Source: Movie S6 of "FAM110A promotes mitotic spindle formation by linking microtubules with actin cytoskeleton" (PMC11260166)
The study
The authors film human RPE1 cells (hTERT-immortalised) entering mitosis and test which proteins affect actin filaments and microtubules at that stage, by depleting them with siRNA.

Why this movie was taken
CLASP2, a protein previously implicated in cross-linking F-actin and microtubules, was depleted. Left, control siRNA (label siNC); right, CLASP2 siRNA (label CLASP2); one cell is featured per panel. Cells stably express a GFP-tagged shuttling actin chromobody (sAC), a probe for actin; only this channel is shown, in high-contrast black and white. Single confocal Airyscan slices, in the plane where the nucleus was largest. Frames are 25 s apart; the printed clock runs from 00:00 to 14:35 (min:s). According to the methods, filming began about 1 min before nuclear envelope breakdown and went on until the metaphase plate formed; whether the clock's zero marks breakdown is unsure. The left panel is blank in the last frame, presumably because that recording is shorter. Scale bar 10 µm.

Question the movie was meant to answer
Where and when does the actin signal change as cells go through early mitosis, and does it look the same or different in control and CLASP2-depleted cells?

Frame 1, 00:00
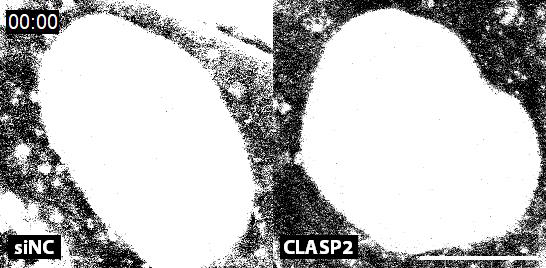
These RPE1 cells are in prophase with the nuclear envelope still separating nucleus from cytoplasm. Known biology sets the stage: CDK1 activity condenses chromosomes, rounds the cell and dismantles pores and lamina, after which spindle microtubules capture chromosomes and gather them into a metaphase plate. In RPE1 cells imaged with the same kind of probe, actin filaments also form at centrosomes and along early spindle microtubules [PMC6520610]. CLASP2 stabilises microtubules and can cross-link F-actin to them in vitro [PMC10011731], so its loss could alter where or how actin gathers around the forming spindle.

The chromobody shuttles between compartments and has a free pool as well as an actin-bound one. Both nuclei are filled with it up to a sharp edge, so the envelopes still hold a large nuclear pool. That signal is saturated and would hide any filaments inside. The cytoplasm is dimmer, with probe-rich, vesicle-sized spots that are probably actin-coated organelles, and the control cell's margin is strongly probe-rich, as expected of cortex. No actin shell stands out around either nucleus, but the saturated interior could mask one.

The control nucleus is a smooth oval, whereas the CLASP2-depleted nucleus has a shallow indentation about 1 µm deep, which in one cell may be ordinary variation. The useful readout will be when the nuclear pool escapes and what actin remains behind.

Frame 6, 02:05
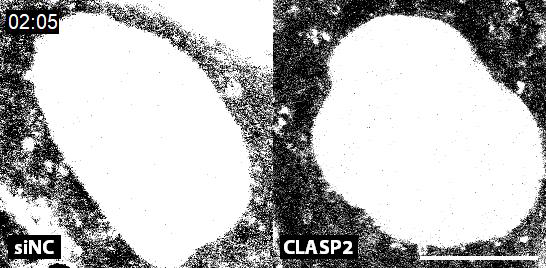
Both cells are still in prophase with the nuclear barrier intact: each nucleus keeps its chromobody pool, uniform and sharply bounded, with no loss detectable beneath the saturation. Clock zero therefore does not mark envelope breakdown.

The nuclei are changing shape. In the CLASP2-depleted cell the original indentation becomes shallower, from about 0.9 to 0.5 µm, while a new dent about 0.8 µm deep forms on the opposite side. Its cross-section also shrinks by roughly 8%, which may be real contraction or a change of plane. The control nucleus tapers at one end and gains a small notch there. In other prophase cells, dynein on the envelope pulls centrosomes and microtubules against the nucleus and dents it [PMC10791920], so similar forces probably act here; nuclear rotation or focal drift could contribute.

Outside the control cell's edge, a narrow probe-poor gap between actin-rich margins closes by about 01:40, as would happen if two cell edges or folds came into contact, or if the gap left the plane. Neither cell has built a distinct actin shell around its nucleus, so no clear CLASP2-dependent actin difference has appeared yet.

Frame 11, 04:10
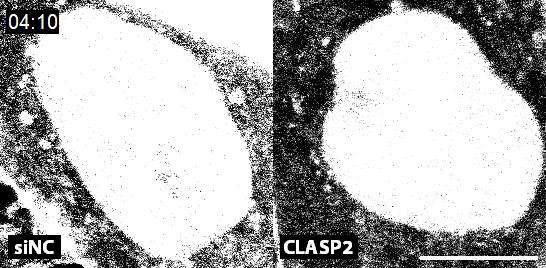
The nuclei are being indented, probably by centrosomes, before they lose their contents. The control notch deepens to about 1 µm by 02:55, and in the CLASP2-depleted cell the newer dent, opposite the original shallow concavity, reaches about 1.4 µm by 03:20. The sharp edge then blurs at both sites, the dents relax, and a small probe-poor patch appears just inside each nucleus. By 04:10 it has moved about 3 µm inward in the control and about 1 µm in the depleted cell.

In other RPE1 cells, envelope-bound dynein moves the separated centrosomes along the nuclear surface to its shortest axis before the envelope opens [PMC10791920]. The patches may therefore be cytoplasm-filled dents that travel over or under the nucleus with a centrosome, displacing nuclear probe from the slice. Without a microtubule channel this is a guess, and an unrelated fold would look similar.

The rest of each nucleus stays almost saturated with chromobody, so the barrier has not failed, although sparse dim points across both suggest that the pool is starting to fall. The dent and patch appear at the same time in both cells, so CLASP2 depletion has not visibly prevented this step.

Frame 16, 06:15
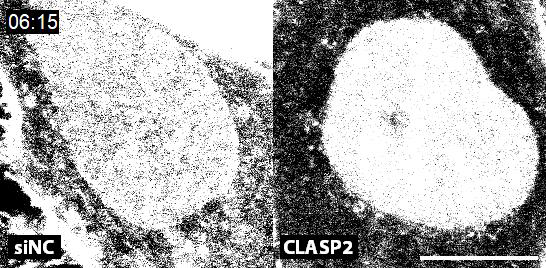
The control nucleus starts to lose its chromobody pool, while the CLASP2-depleted nucleus still largely holds its own. In both, the probe-poor patch first travels roughly 3 µm deeper, to near the nuclear centre. It is most distinct at 05:00-05:25 in the control and tightens into a compact spot that persists at 06:15 in the depleted cell.

A hole in a freely diffusing pool should refill within seconds, so a patch lasting two minutes must be something that keeps nuclear probe out. A cytoplasmic dent with a centrosome in it, pressed into the nucleus from above or below, fits best and would be placing a future spindle pole at the centre; it cannot be confirmed without a microtubule marker.

From 05:25 the control nucleus dims throughout rather than from one side, and the patch is lost in the general decline. Such even loss fits dismantled pores across the envelope, though tears outside the slice are possible. It is still richer than the cytoplasm at 06:15, so mixing is incomplete. The depleted nucleus at 06:15 resembles the control at about 05:25. A lag of under a minute may be ordinary timing variation. Meanwhile gaps widen beside the control cell and the depleted cell's actin-rich margin moves into view, consistent with both cells beginning to round.

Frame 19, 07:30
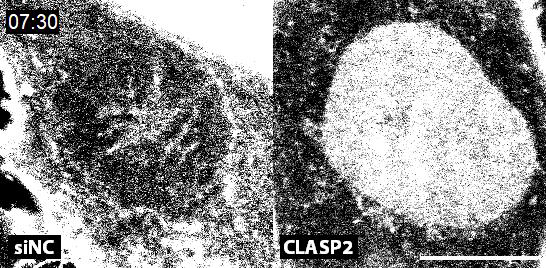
The control cell loses its nuclear pool to the cytoplasm, and actin strands appear in the opened nuclear space. Nuclear chromobody falls past cytoplasmic level at about 07:05, as expected when pores and lamina have come apart. At 06:40 a thin probe-rich rim outlines the nucleus, brighter than either side of it. RPE1 cells are known to gather actin on the cytoplasmic face of the envelope and its remnants at this stage [PMC6634967], so this rim is probably that actin, though probe on membrane would look alike.

As the free pool clears, short probe-rich strands emerge near the centre, first clearly at 07:05 and densest at 07:30, when the longest reach almost 5 µm. They flank the place where the probe-poor patch had settled. In RPE1 cells carrying this kind of probe, actin filaments assemble at centrosomes and along growing microtubules in prometaphase [PMC6520610], so these strands are probably that spindle actin. By 07:30 the space around them holds less probe than the cytoplasm, perhaps because chromosomes and spindle take up volume.

The CLASP2-depleted nucleus now dims throughout, resembling the control about 80 s earlier. Its patch fades and its concavity nearly straightens, but its edge stays sharp and no strands show. Small actin-rich rings about 1 µm wide lie in its cytoplasm near the nucleus.

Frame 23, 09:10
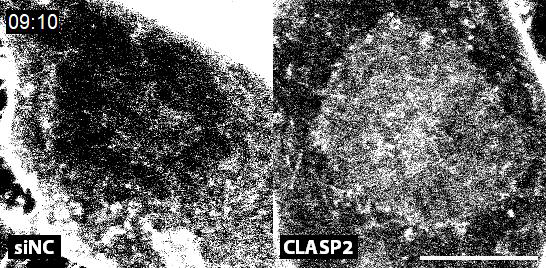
The control cell's spindle actin is short-lived: the strands stay clear until 08:20 and have mostly gone by 08:45, little more than 90 s after they first showed. The space they occupied becomes steadily poorer in chromobody than the cytoplasm, probably because spindle and chromosomes exclude free probe. Meanwhile actin-rich clusters gather in the cytoplasm between this region and the cortex, and brighten to 09:10. They may be actin around organelles displaced from the spindle, but no organelle marker shows this.

The CLASP2-depleted nucleus loses its pool across its whole area rather than from one side. The decline is uneven in depth: a broad central region, close to where the earlier patch sat, stays richer in probe than its surroundings from about 08:20. It could be actin building around a spindle pole, or probe retained on chromatin. The nuclear edge is recognisable until 08:45 and breaks up by 09:10, when the interior is still richer than the cytoplasm. This resembles the control at about 06:40-07:05, so the lag has grown to roughly two minutes. Slower permeabilisation is possible, but one cell cannot separate that from normal variation. Small actin-rich rings, best seen at 07:55-08:20, sit against the nucleus in this cell.

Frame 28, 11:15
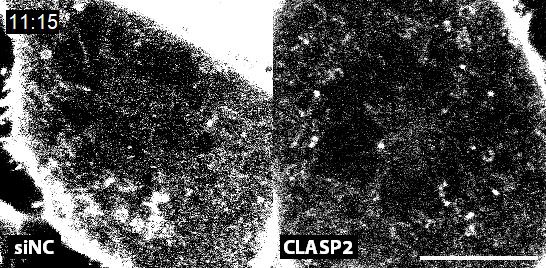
The CLASP2-depleted cell completes nuclear mixing and then, like the control, shows actin strands in the opened nuclear space. Its edge fades between 09:35 and 10:00, when a faint, broken probe-rich rim marks it, probably actin or probe on envelope remnants. Away from the centre the interior matches the cytoplasm at about 10:00 and falls below it by 10:25, about three minutes after the control did so. The lag has widened, though two cells cannot show that depletion causes it.

The central probe-rich cloud persists as the rest clears. It narrows and resolves by 10:25-10:50 into a few thin strands that diverge from a point near the earlier patch, and only a faint trace is left at 11:15. They occur at the matching place and stage to the control's spindle actin, so CLASP2 is not visibly required to form them, at least in a cell with whatever protein remains after siRNA. They look fewer and weaker than the control's, but that could reflect dimmer labelling or a different plane.

In the control, the former nuclear region stays probe-poor, with only occasional faint strands at its border. Actin-rich clusters remain between it and the cortex, and the cortex is now a thick, continuous band with gaps outside.

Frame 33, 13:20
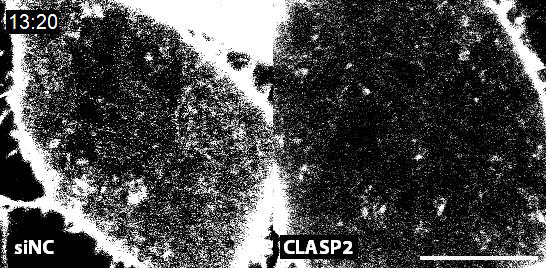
Both cells are now in open mitosis and rounding up, with actin concentrated at the cortex. In the control a continuous actin-rich rim bears fine spikes, and a long thread crosses the widening gap to its neighbour, as expected of a contracting cortex that leaves retraction fibres behind. In the CLASP2-depleted cell a similar thick rim continues inward along one flank and comes into view along the other.

The control keeps a probe-poor central region, clear again by 12:55, where spindle and chromosomes probably lie. A curved strand at its border at 12:05 and a faint arc at 13:20 may be actin or membrane-associated probe. The actin-rich clusters between this region and the cortex shrink after 12:30. In metaphase HeLa cells a travelling wave of actin coats and moves mitochondria [PMC11076292], so comparable actin on organelles is possible here, but it is a guess.

The CLASP2-depleted cell shows brief curved strands near one end at 12:05, then a broad, more uniform probe-poor interior. Small actin-rich dots and rings, clear at 11:40, are scattered outside the centre and change place between frames. Depletion has not abolished central clearing, rings or a strong cortex. Without a DNA marker, metaphase cannot be confirmed.

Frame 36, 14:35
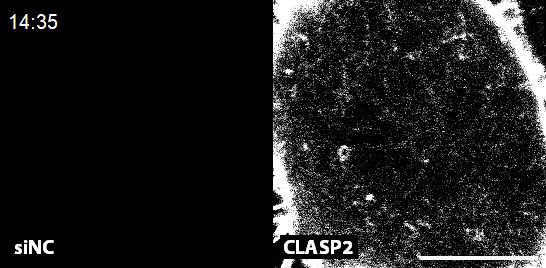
The CLASP2-depleted cell keeps rounding: its actin-rich cortex creeps inward by a few tenths of a micrometre along parts of both flanks by 14:35, which drift alone would not produce, and retraction fibres span the gaps outside. One flank has come in by about 2 µm since it entered the view at 05:50. Actomyosin tension, and so cortical contraction, therefore does not visibly fail after depletion.

Its interior remains probe-poor, but small actin-positive foci change place between frames, and some resolve as rings about 1 µm wide around empty centres, as they have since about 06:40. These are probably actin-coated vesicles or other organelles. At 14:35 a thin, broken strand several micrometres long also appears near one end of the cell; it could be a short actin cable, but one frame cannot establish its lifetime.

By 14:10, when the control is last seen, its central clearing has become patchier and its clusters near the cortex smaller and more streak-like. Both cells thus lost their nuclear pool, briefly formed central strands and retained a strong cortex. The later and slower loss of the nuclear pool after depletion is the clearest difference, but it comes from a single pair of cells.

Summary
These RPE1 cells go from a closed nucleus to open mitosis while remodelling cortical and internal actin. Both nuclei begin full of chromobody, saturated in this display. Before the barrier fails, each is dented to 1-1.4 µm, and from 03:20 a small probe-poor patch travels from the dent to near the nuclear centre, probably a dent carrying a centrosome.

The control then loses its pool visibly from 05:25, passing cytoplasmic level near 07:05; the CLASP2-depleted cell dims from about 06:40 and matches near 10:00. A thin probe-rich rim outlines each nucleus as it empties (06:40-07:05 and 09:35-10:00). Strands then appear near where the patch had settled, at 07:05-08:20 in the control and 10:25-10:50 after depletion, and soon fade. Both former nuclei become poorer in probe than their surroundings. Meanwhile actin-rich cortices with retraction fibres draw in around both cells.

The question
The movie answers this partly. Actin signal changes in the same places and order in both cells: the nuclear pool leaves, a rim shows, brief strands form at the centre of the former nucleus, and actin persists at the cortex and in small foci. Strands appear within about 25 s of equalisation in both (07:05 and 10:25), so CLASP2 is not visibly required for them. They match the spindle actin known from RPE1 cells [PMC6520610]. The depleted cell empties later and its strands look sparser, but one cell per condition cannot establish either effect. Frames 04:10, 07:30, 10:50 and 14:35 show the sequence. Saturation hides any filaments in the early nuclei, residual CLASP2 or CLASP1 may compensate, and without microtubule or DNA markers neither cross-linking nor metaphase can be judged.

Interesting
1. The nuclear pool was lost more slowly after depletion: the same fall in displayed signal took about 75 s in the control and nearly two to two and a half minutes in the depleted cell, against about a minute in two other control cells of the study. Stabilised microtubules may help dynein tear the envelope, so weaker pulling could slow permeabilisation. Confidence is low, because display scaling differs between cells and one cell was seen. Test with an inert nuclear reporter and lamin marker in many cells, with rescue by siRNA-resistant CLASP2.

2. Strands appeared where the probe-poor patch had settled, as if a centrosome had marked the site. In another control cell of the study, with microtubules labelled, such strands lie around the spindle poles beside growing microtubules. I am fairly confident these are spindle actin, less so of their link to the patch. In mouse fibroblasts Arp2/3 inhibition, but not formin inhibition, reduced centrosomal actin [PMC6520610]. Test with tubulin and centrosome markers, asking whether microtubules still follow the strands without CLASP2.

3. Small actin-rich rings, about 1 µm wide, changed place in the depleted cell from 06:40 to the end, while the control mostly showed larger clusters near its cortex. They may be actin-coated endosomes or other organelles. I am fairly confident they are rings, but not that depletion affects them, since the planes differ. Test with organelle markers, Arp2/3 inhibition and tracking in matched controls.

